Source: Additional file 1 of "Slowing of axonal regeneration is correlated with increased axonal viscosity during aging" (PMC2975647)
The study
The authors culture sensory neurons from the dorsal root ganglia of neonatal and adult rats, measure how fast their axons grow, and use force-calibrated needles to compare the mechanical properties of the axons at the two ages.

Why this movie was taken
It is the neonatal example of normal growth, with no needle pulling. Neurons grew 2-3 days on polyornithine-coated plastic and were stained with MitoTracker Red CMX-Ros, which labels mitochondria; those docked in the axon serve as position markers along it. Left: phase contrast, taken only every 15-30 min, so the image is held between updates. Middle: MitoTracker fluorescence, stated as every 2 min (the file averages about 3 min per frame). Right: a fixed kymograph of the straightened right axonal branch, with distance vertical and time left to right; a dot along its top marks the current time. Clock in h:min, 0:00 to 3:58. Vertical bar 20 µm; arrow 1 hour.

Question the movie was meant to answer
What do docked mitochondria along the axon do, if anything, while the axon grows on its own?

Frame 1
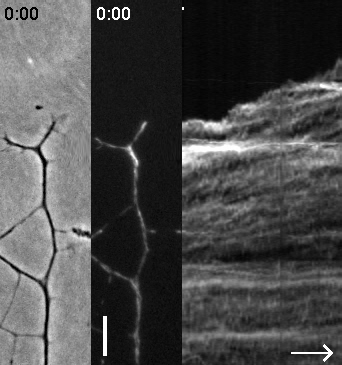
A neonatal sensory axon is growing with no external pull, its cell body out of view and its advancing end split into two branches, each led by a growth cone. Microtubules and neurofilaments fill the shaft, linked to an actin cortex under the membrane. Growth cone actomyosin pulls on this framework while adhesions to the polyornithine resist. In other work, kinesin and dynein carry some mitochondria along microtubules, while others dock to the cytoskeleton and move only if it moves. That makes docked ones position markers: if the axon lengthens only by assembly at the tip, they should stay put; if the shaft stretches or slides forward, they should drift tipward, faster nearer the tip.

At the start, the right branch reaches only about 15 µm beyond the fork. Its growth cone spreads a thin, phase-pale veil ahead of the MitoTracker signal, so mitochondria stop short of the leading margin. They are densest just behind the fork, probably an accumulation supplying both branches, although a thicker shaft would also look brighter. The trunk bends where side processes join it, suggesting that these processes are under tension and hold it sideways. They may also anchor it. One frame cannot separate docked from travelling mitochondria; the kymograph already holds the whole run, so motion must be judged as the clock advances.

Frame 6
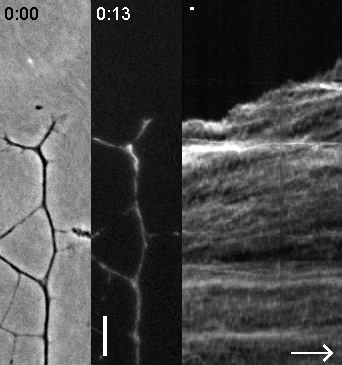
The axon's tip region is rearranging more than it is growing. Over 13 minutes mitochondria reach about 2 µm further into the right growth cone and splay sideways there, probably along microtubules exploring the veil. The kymograph's leading edge stays nearly level over this stretch, so this is not yet clear elongation. In the left branch, the forked end of the MitoTracker signal resolves into a single strand that extends 1-2 µm and reaches the edge of the field, so that branch may be the one growing.

Farther back, the bend in the trunk shifts tipward by roughly 2 µm, an early hint that the shaft itself is being carried or pulled forward, though sliding of its attachment point could do the same.

In the left-hand side process nearest the fork, faint signal beside the trunk shortens to a stub, but a brighter mitochondrial cluster about 20 µm out persists and sits about 2 µm farther from the trunk by 0:07. The process therefore keeps its mitochondria while they shuffle along it, probably by motor transport. Phase is still the image from 0:00, so the outline of the process cannot be checked.

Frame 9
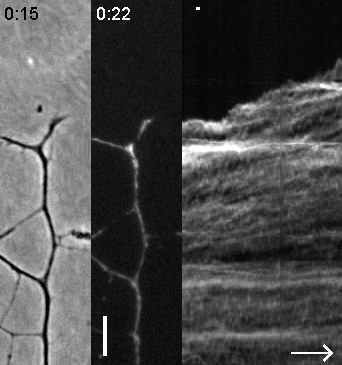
The axon's tip is reorganising its framework before any net advance. The new phase image shows the right growth cone's pale veil replaced by a dense, tapering process turned sideways, the way its mitochondria splayed earlier. Probably microtubules have filled that side while the rest of the veil withdrew. The mitochondrial front hardly moves between 0:13 and 0:22, matching the kymograph's level edge. The left branch has also resolved its forked end into one straight process.

Phase shows the left-hand process nearest the fork intact, so the fading of its signal beside the trunk was not retraction. Its outer cluster persists and the signal next to the junction brightens again, as expected of motor-driven traffic.

The shaft's forward shift now looks less certain. The trunk's bend sits about 3 µm tipward of its 0:00 position, but the two right-hand processes there now join closer together, and the left-hand junction has not followed. Lateral tension is probably being redistributed as attachments slide or zipper. MitoTracker shows the bend nearly stationary since 0:13, so sustained shaft advance is not yet evident.

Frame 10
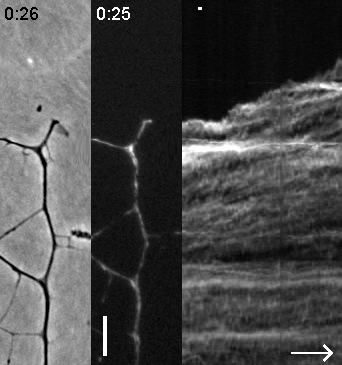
The right growth cone is still steering rather than advancing. In the new phase image the sideways-tapering process is gone, and a pale veil now fans out from the dense tip, angled back toward the trunk. Actin probably drove this new spread, while the shaft ends at almost the same distance from the fork. The mitochondria still bend sideways about 3 µm, stopping where the dense part ends and leaving the veil empty. My suggestion that microtubules had consolidated that side now looks too strong: whatever filled it was short-lived.

The zippering of the right-hand processes has also reversed: they now meet the trunk separately, joined by a cross-link farther out. The trunk's bend stays put, so lateral pull may be redistributed without moving the shaft.

Farther back, MitoTracker signal now runs about 12 µm along a side process already present in phase, where only a stub and a spot were visible three minutes before. That is probably motor transport, too fast and too local to reflect shaft movement.

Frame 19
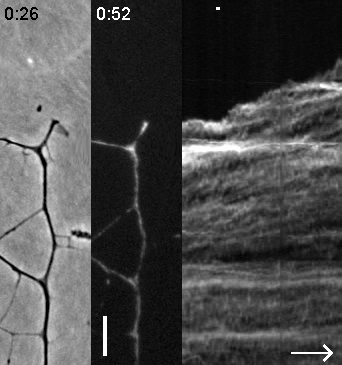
The right branch has withdrawn its mitochondria from the sideways excursion and is gathering them behind a stalled front. The hook of MitoTracker signal folds back into a knob by 0:34. By 0:46 a dense bar about 4-5 µm long fills the outer half of the branch, reaching no farther from the fork than before. The microtubules that carried mitochondria sideways were probably withdrawn or realigned with the branch, while arrivals accumulated. With phase still held at 0:26, the veil's response is unknown.

The trunk's bend becomes blunter and shifts about 1 µm away from the right-hand processes, suggesting slightly less pull there. The 12 µm run of signal in the rear side process has shrunk to a spot, which fits transient motor traffic.

The fork and the kymograph's edge hold still, yet the pattern of mitochondria in the outer trunk moves about 3 µm tipward between 0:25 and 0:52, roughly 6 µm per hour. Docked mitochondria are therefore probably drifting past a bend held by its attachments, which made the bend a poor gauge of shaft movement. The right branch is stalled, so whatever carries them forward is not its advance; growth of the left branch is one possibility.

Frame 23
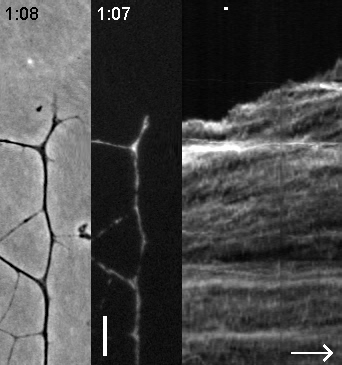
The right growth cone is ending its stall, sending out new processes while mitochondria begin to follow. Phase at 0:57 shows the pale fan replaced by a small forward lobe and a thin sideways filament. By 1:08 these have become a forward process reaching about 13 µm past the dense tip and a curved side process of similar length. Actin probably built both.

Between 1:01 and 1:07 the dense mitochondrial bar loosens, forks briefly and spreads, with its front about 2-3 µm farther out, as the kymograph's edge starts to climb. Microtubules have probably begun entering the forward process, though most of it still lacks MitoTracker signal.

The fork barely moves, so this elongation lies beyond it; the trunk's pattern changes too much here to measure drift. In the left-hand side process, a phase-dark swelling has come about 5 µm closer to the trunk between 0:26 and 0:57 and nearly as far again by 1:08. A mitochondrial cluster has brightened at the swelling since 0:57, so this is probably a travelling bulge loaded with cargo. The right-hand processes have lost their ladder-like cross-link, yet the trunk stays bent, so lateral pull persists.

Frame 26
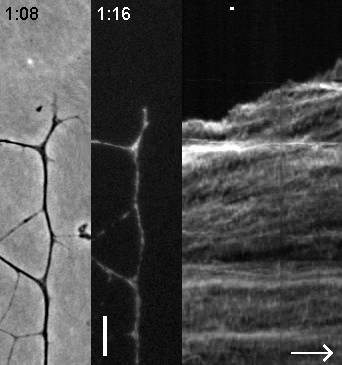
The right branch has begun elongating, with mitochondria entering its forward process. Their front advances about 3 µm by 1:10, pauses, and gains roughly another 1 µm by 1:16. MitoTracker now fills roughly half of the 13 µm process seen in phase at 1:08, while the curved side process gains no more than a nub. Microtubules have probably invaded the forward process, giving motors a track and committing growth to that direction. A bright knob stays near the former dense tip, where the two processes diverge.

The fork holds its position, so this interval adds length beyond it; the kymograph's edge climbs while the fork's bright band stays level. This does not exclude slower drift or stretching in the trunk. The trunk's bend relaxes about 1 µm away from the right-hand processes, suggesting slightly less lateral pull.

In the left-hand side process, the cluster that lay in the travelling swelling stays nearly put until 1:13, then shifts about 4 µm toward the trunk, so its motion is intermittent, as expected of motor-driven cargo.

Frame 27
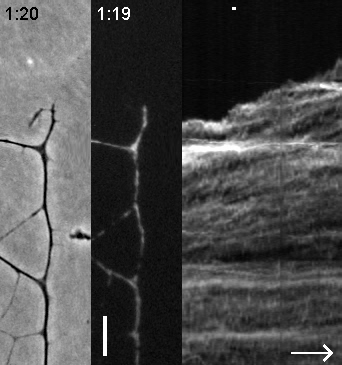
The right branch is consolidating its forward process into axon. The phase image at 1:20 shows it dense and shaft-like to about 7 µm past the former dense tip, with MitoTracker filling nearly all of it. This supports my earlier suggestion that microtubules invaded this process. The thin extension beyond has shortened, and the curved side process has withdrawn to a nub, so the branch thickened one path while losing its longest exploratory reach. The mitochondrial front itself gains barely 1 µm since 1:16. A new filament links the tip to a dark rod lacking MitoTracker signal, possibly a filopodium gripping debris.

The right-hand processes on the trunk are now mere stubs, and the bend has eased slightly, which fits reduced lateral pull. The fork stays put.

In the left-hand side process, the phase-dark swelling has shifted another 4-5 µm toward the trunk, in step with its mitochondria, which supports a travelling bulge carrying this cargo.

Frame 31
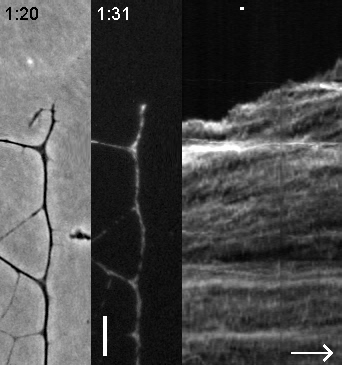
The right branch is pulling straight and loading its end with mitochondria, with little new length. Between 1:22 and 1:28 the kink at the former dense tip smooths out, and the bright knob there, which I placed where the two processes diverged, disperses. A side adhesion at that point probably let go, leaving the branch taut between fork and tip, although microtubule realignment could also straighten it. By 1:31 a new bright knob sits at the very end, yet the front has gained only about 1 µm. Mitochondria are probably piling up where their microtubule tracks end, much as they did during the earlier stall.

The fork keeps its position but dims, as the kymograph's bright band also shows, so some mitochondria have probably left it.

In the left-hand side process, the cluster moves about 3 µm closer to the trunk and ends as a nub at the junction. The junction barely shifts, so the cargo travelled; at well under 1 µm/min on average, it was slow or intermittent. Phase is still held, so whether the bulge accompanied it is unknown.

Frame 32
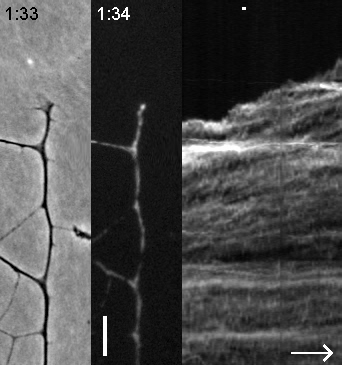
The right branch is rebuilding its growth cone after straightening, without net lengthening. The new phase image shows a small veil at the tip, probably freshly assembled actin, where there had been only a tapered point. The shaft behind it has lost most of its kink and swung about 2-3 µm toward the left branch, while the old side nub is reduced to a short spike. This supports release of a side adhesion. The mitochondrial knob ends just short of the veil's margin. The rod is gone although a filament remains, so it was probably debris that came loose.

In the left-hand side process, the phase-dark bulge has reached the trunk and left a thickened junction. Its mitochondria have merged into a bright spot there, so bulge and cargo travelled together.

A thin process now bridges the trunk's bend to the debris beside it, and the debris has tilted. The process may be pulling on it, but the bend itself hardly shifts. The fork holds still.

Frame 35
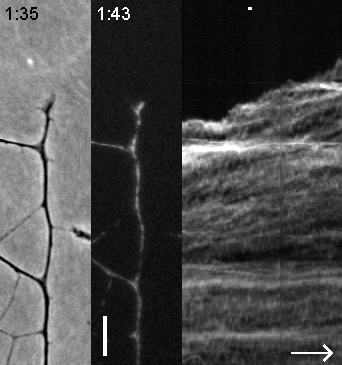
The right growth cone is pushing its leading margin out again, and its mitochondria are starting to spread into the new territory. Between phase images at 1:33 and 1:35 the small veil extends about 4 µm, too fast for shaft growth and probably driven by actin assembly. The mitochondria lag: the end knob persists at 1:37, bends toward the veil by 1:40, and opens into a Y by 1:43. One arm follows the veil; the other, shorter, points toward the old side spike. Microtubules have probably splayed into both, but the mitochondrial front gains only about 1 µm, so this is exploration more than elongation.

Behind the tip, MitoTracker signal thins along mid-branch while the fork's bright signal extends several micrometres into the branch base. The fork itself does not advance, but the pattern of mitochondria in the outer trunk moves 1-1.5 µm tipward in these nine minutes. The mitochondria entering the branch are therefore probably carried past a fixed fork. The bright spot at the left-hand junction joins this drift: it lengthens along the trunk and edges tipward, so its cargo did not stay at the junction.

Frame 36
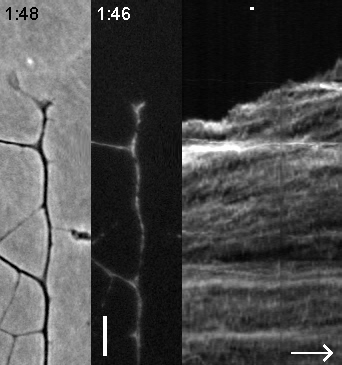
The right growth cone is switching direction, having sent a long exploratory process toward the left branch's side. In the 1:48 phase image a thin process about 20 µm long leaves the cone where the old side spike stood and ends in a pale, paddle-like expansion. Actin probably drove this, at more than 1 µm/min on average over 13 minutes. The veil advancing at 1:35 has meanwhile shrunk to a short arm, so the cone traded one leading edge for another.

Mitochondria barely follow: by 1:46 the Y's shorter arm, on the spike side, has lengthened by 1-2 µm, and nearly the whole new process lacks MitoTracker signal. Microtubules may be entering its base, but nothing yet commits the axon to this path.

In phase, the fork and right branch have swung about 1 µm the same way, perhaps pulled by the new process, although the left branch could also be pulling. MitoTracker, two minutes earlier, shows the fork essentially still. Mitochondria thin further along mid-branch, while the trunk's bend holds.

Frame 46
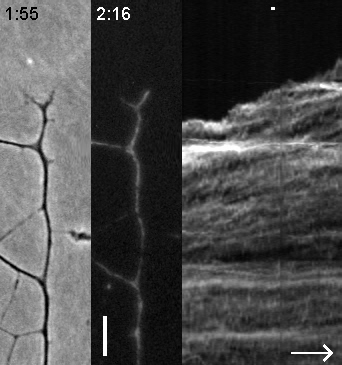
The right growth cone has drawn back the outer half of its long exploratory process and is extending the opposite arm of the Y. Between phase images at 1:48 and 1:55, the 20 µm process loses its paddle and roughly half its length, probably through failed adhesion and actomyosin retraction. The short arm left from the 1:35 veil meanwhile grows into a slender process about 9 µm long. Mitochondria favour this arm: their front advances about 6 µm by 2:16, in small steps, and probably marks microtubules invading it. Only faint signal enters the rival arm, so the branch is not exclusively committed.

The Y's vertex moves only about 1 µm, so most of the new length lies beyond it, as the kymograph's climbing edge also shows. The trunk bends more sharply at the fork, probably because the left branch is pulling sideways.

In the kymograph, streaks near the tip tilt forward while bands far back stay level. That fits stretching greatest near the tip, though transport could contribute. Mitochondria also appear faintly in the thin left-hand process nearest the fork, probably motor-driven.

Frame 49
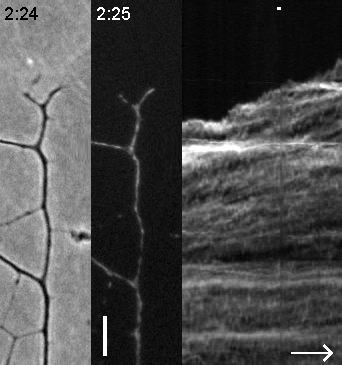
The right growth cone is turning into a true bifurcation, with both arms becoming axon-like. Since the 1:55 phase image, the arm favoured by mitochondria has grown from about 9 to 14 µm, and it is dark and curved away from the left branch. Its mitochondrial front gains about 3 µm between 2:16 and 2:25, so microtubules probably keep invading behind the actin-rich end. The rival arm has kept its length but thickened, and its faint MitoTracker signal now resolves into separate spots, partly through sharper focus. The stem of the former exploratory process has therefore survived and is being consolidated.

The Y's vertex and the fork hold position, so new length still lies beyond the vertex.

The thin left-hand process nearest the fork has swung several micrometres tipward while its junction stays put, so its far attachment probably shifted. A swelling along it coincides with a mitochondrial spot, probably another travelling bulge carrying cargo.

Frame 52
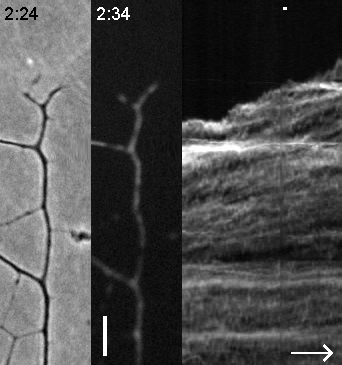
The right growth cone keeps both arms, and the arm favoured by mitochondria may be inching outward while the framework behind it holds still. Its mitochondrial front ends about 2 µm farther out at 2:34 than at 2:25, but focus was lost at 2:28 and only partly recovered, so blur accounts for some of that gain. The kymograph's edge is also climbing only gently here, consistent with slow microtubule and mitochondrial entry. Phase is still held at 2:24, so the actin-rich end beyond cannot be judged.

The rival arm keeps a patch of mitochondria near its end, still separated from the vertex by a nearly empty stretch. These mitochondria have probably paused there, although the separate spots can no longer be told apart. The arm is therefore maintained but not visibly gaining supply.

The vertex, the fork and the trunk's bend keep their positions, so no whole-shaft displacement is visible. The dimmer, smoother trunk reflects defocus rather than mitochondrial loss, and individual docked mitochondria cannot be followed over this interval.

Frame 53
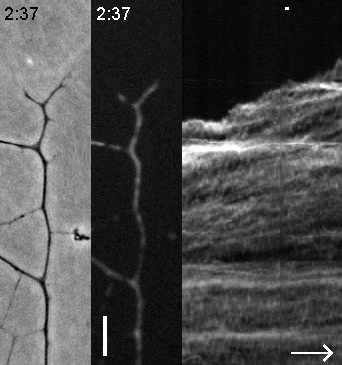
The right growth cone is extending its favoured arm and probably pulling it taut. In phase, the arm's dense part keeps its roughly 14 µm length but has straightened since 2:24. A thin process now reaches about 8 µm beyond it, probably actin-driven exploration whose pull on the substrate straightens the arm.

Mitochondria fill the dense part and barely enter the new process. Focus has improved, yet their front remains as far out as at 2:34, perhaps 1 µm farther, so the earlier gain was not just blur.

The rival arm's end has narrowed and turned slightly tipward without clearly lengthening. Its mitochondrial patch stays put, which fits maintenance rather than growth.

The fork and vertex hold position. Small spikes now mark bends on the branch and on the trunk just behind the fork, possibly filopodia pulling sideways. In the thin left-hand process nearest the fork, the swelling sits 2-3 µm farther from the trunk with a mitochondrial spot still beside it, supporting a travelling bulge.

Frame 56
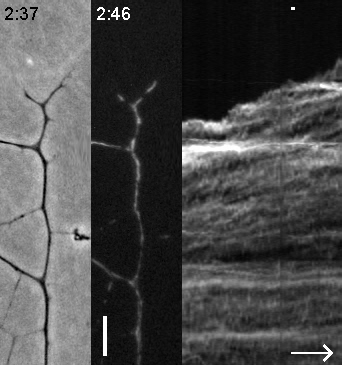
The favoured arm has paused, and its mitochondria are redistributing within it. MitoTracker reaches no farther out than at 2:37, matching the nearly level kymograph edge. The continuous signal along the arm thins at 2:40 and parts by 2:43 into a stub at the vertex and a 4-5 µm group at the end. Sharper focus helps expose this gap, but it widens after focus has recovered. The outer group probably holds where the microtubule tracks end, while resupply from the branch is sparse. The rival arm keeps its patch, so both arms persist without visible elongation.

The fork and vertex hold position. Mitochondria now resolve as separate stretches along trunk and branch, but the change of focus prevents measuring their drift over these nine minutes, so this interval neither supports nor weakens it.

In the thin left-hand process nearest the fork, the mitochondrial spot moves another 2-3 µm from the trunk, supporting outward motor transport. A faint signal beside the debris shifts 3-4 µm toward the trunk: either the connecting process is reeling debris in, or cargo is travelling along it. Held phase cannot decide.

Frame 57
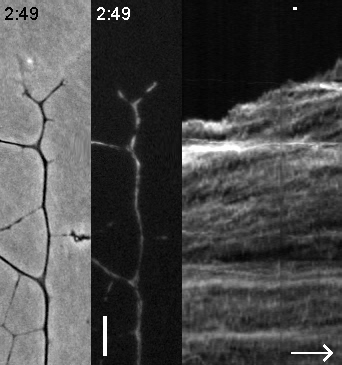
The tip has shifted its exploratory activity to the rival arm while the favoured arm stays stalled. Since the 2:37 phase image, the favoured arm has lost the thin process beyond its dense end. The rival arm has gained a small spread and a pale, slender process about 18 µm long, probably built by actin.

Mitochondria follow only at its base: between 2:46 and 2:49 the rival arm's patch lengthens, its front advancing 2-3 µm, while the gap behind it nearly closes. Resupply from the branch and fresh microtubule entry probably contribute. The favoured arm's mitochondria gain no ground and stay separated from the vertex, so "favoured" no longer predicts where growth will go. The vertex has swung about 1 µm toward the rival arm in phase, suggesting a shifting balance of pull; the fork holds.

The debris end nearest the trunk has moved about 2 µm closer and matches the MitoTracker signal there, favouring reeling-in over cargo transport. In the left-hand process nearest the fork, swelling and mitochondrial spot again lie together, farther from the trunk.

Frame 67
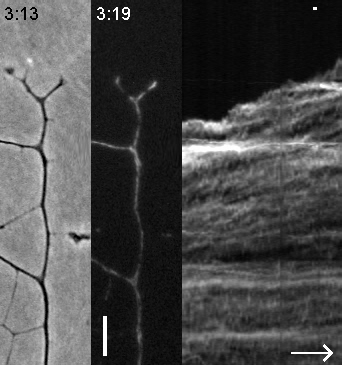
The rival arm is turning its exploratory reach into axon, while the favoured arm stays stalled. Between phase images at 2:49 and 3:13, the rival arm's dense part lengthens from about 10 to 14 µm and straightens. The slender process has gone, and a new one about 8 µm long ends in a dark, paddle-like swelling. The mitochondrial front advances 6-7 µm, mostly by 3:04, and then nearly holds, leaving the new process empty. Microtubules have probably invaded the consolidated part. The favoured arm's mitochondrial gap closes by 2:58, but its front does not advance and a knob forms there. The level kymograph edge agrees with this stall.

The vertex sits 1.5-2 µm farther tipward, while the fork and the branch's side spike hold nearly still. Between those two fixed landmarks, a mitochondrial patch and the gap ahead of it move about 4 µm tipward, roughly 8 µm per hour, so docked mitochondria are probably being carried forward inside a branch whose outline stays put. The arms are probably pulling the vertex and this framework forward, though zippering of the arms' bases could also move the vertex.

In the left-hand process nearest the fork, swelling and mitochondrial spot travel another 7-9 µm outward, supporting slow transport.

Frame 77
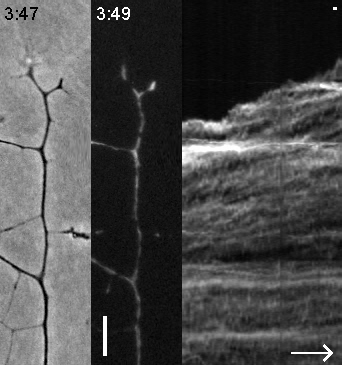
The rival arm is taking over as the leading path and probably pulling the outer branch longer. Its dense part stays about 14 µm long but swings more tipward, carrying its end roughly 5 µm forward. The paddle is gone by 3:21, and fine filopodia surround the tip by 3:47. Its mitochondrial front gains about 6 µm, mostly after 3:34, then a gap opens behind it, so resupply is probably sparse. The kymograph's faint upper edge climbs, while the level bright band below probably represents the stalled favoured arm's knob.

The vertex moves another 2-2.5 µm tipward while the fork and side spike keep their axial positions. Zippering should shorten both arms; only the favoured one shortens, by about 2 µm, which favours stretching of the outer branch. Mitochondria inside the branch agree: their pattern moves about 2.5 µm tipward between 3:19 and 3:37, against about 0.5 µm far back in the trunk.

The junction of the left-hand process nearest the fork slides about 5 µm rearward along the trunk, confirming that attachments are poor markers of shaft movement. The debris and its MitoTracker spot move closer to the trunk, supporting reeling-in.

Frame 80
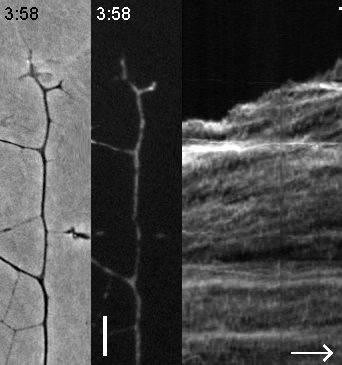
The leading rival arm is rebuilding a broad growth cone and drawing mitochondria into it. By 3:58 its dense core reaches beyond the earlier tip, with a process toward the left branch and a pale looped lobe on the other side, probably new actin-rich spread. Its mitochondrial front gains about 3 µm, mostly by 3:52; the group's rear stays put, and faint signal enters the left-hand process from 3:55. The gap behind narrows.

The vertex moves another 2 µm tipward while fork and side spike hold. The favoured arm's end also holds. This time both stems shorten, so zippering now looks as plausible as stretching, weakening my earlier preference.

Over the run, the front advances about 30 µm. Mitochondrial patches drift tipward at about 6 µm per hour in the outer trunk during the first hour and 6-8 µm per hour in the right branch from about 2:35, but mostly 0-2 µm per hour farther back, while the fork stays fixed. In other neurons motors move mitochondria at 360-3,600 µm per hour, whereas stretching carries docked ones at 1-50 (PMC3823856). Docked mitochondria are therefore probably carried by a shaft that stretches more toward its growing ends, sliding past the fork.

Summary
A sensory axon grows when actin extends exploratory processes, microtubules probably invade some of them, and mitochondria follow. Here the right branch stalled for about an hour while its growth cone repeatedly reshaped and mitochondria gathered at its end. From 1:07 to 1:20 it turned one forward process into shaft. It then straightened, probably as a side adhesion let go, and rebuilt a growth cone by 1:34. From 1:43 its mitochondria split into two arms. One led until about 2:37, then stalled. The other partly withdrew, survived, consolidated between 2:49 and 3:19 and was leading by 3:47. The front advanced about 30 µm in 3:58, in bursts separated by pauses.

The fork stayed within about 1 µm of its place along the axon, although mitochondria behind and beyond it drifted tipward. The trunk straightened as side processes withdrew or shifted, which suggests that they pulled on it. Mitochondria entered new processes late and incompletely, and also travelled in side processes.

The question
Largely answered. Docked mitochondria drift slowly tipward as the axon grows unaided. Patches and gaps can be followed in the MitoTracker frames themselves and match the kymograph's streaks. In the outer trunk they moved about 6 µm per hour during the first hour; a patch in the right branch moved about 4 µm between 2:49 and 3:19 while the fork and a side spike held still. Farther back most moved 0-2 µm per hour. That gradient fits a shaft that stretches toward its growing ends; pure tip assembly would leave the patches still. The same pattern, slow or stationary near the cell body and forward near the growth cone, is reported in other neurons, where motor transport is at least several times faster than any drift seen here (360-3,600 µm per hour, PMC3823856).

Limits remain. Patches are groups, not single mitochondria. The rear is noisy, with a few faint gaps tilting as steeply as the outer trunk in the first hour, and its level bands coincide with junctions. No microtubules or forces were imaged, so stretching is inferred. The adult movie is needed to compare ages.

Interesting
1. The outer trunk drifted while the right branch was stalled. Meanwhile the left branch's end left the field, and streaks within that branch later moved outward at roughly 7-20 µm per hour. The left branch may have drawn the trunk's framework forward, with the fork sharing material between branches. The trunk drift is well supported; the cause is a guess. Test: image both tips in one field and detach or cut one branch.

2. The fork holds still while mitochondria pass through it, and a side-process junction slid rearward between 3:26 and 3:47. In other axons branch points are reported to move forward with docked mitochondria (PMC3823856), so this fork is probably adhesion-held. Moderately sure. Test: photobleach marks on microtubules across the fork, with adhesion and membrane markers.

3. The arm first favoured by mitochondria stalled, and its rival took the lead. Mitochondrial entry may report microtubule invasion without fixing the winner. The switch is clear; its cause is a guess. Test: image EB3 and actin with mitochondria, then locally stabilise microtubules or release mitochondria in one arm.

4. Phase-dark bulges moved along the left-hand process at roughly 10-25 µm per hour, toward the trunk from about 0:26 to 1:33 and outward from about 2:24, with mitochondrial signal beside them from about 0:57. They could be packets of cargo swelling a thin process. Fairly sure they travel together; the mechanism is unknown. Test: fast imaging with membrane and microtubule labels, plus kinesin or dynein inhibition.

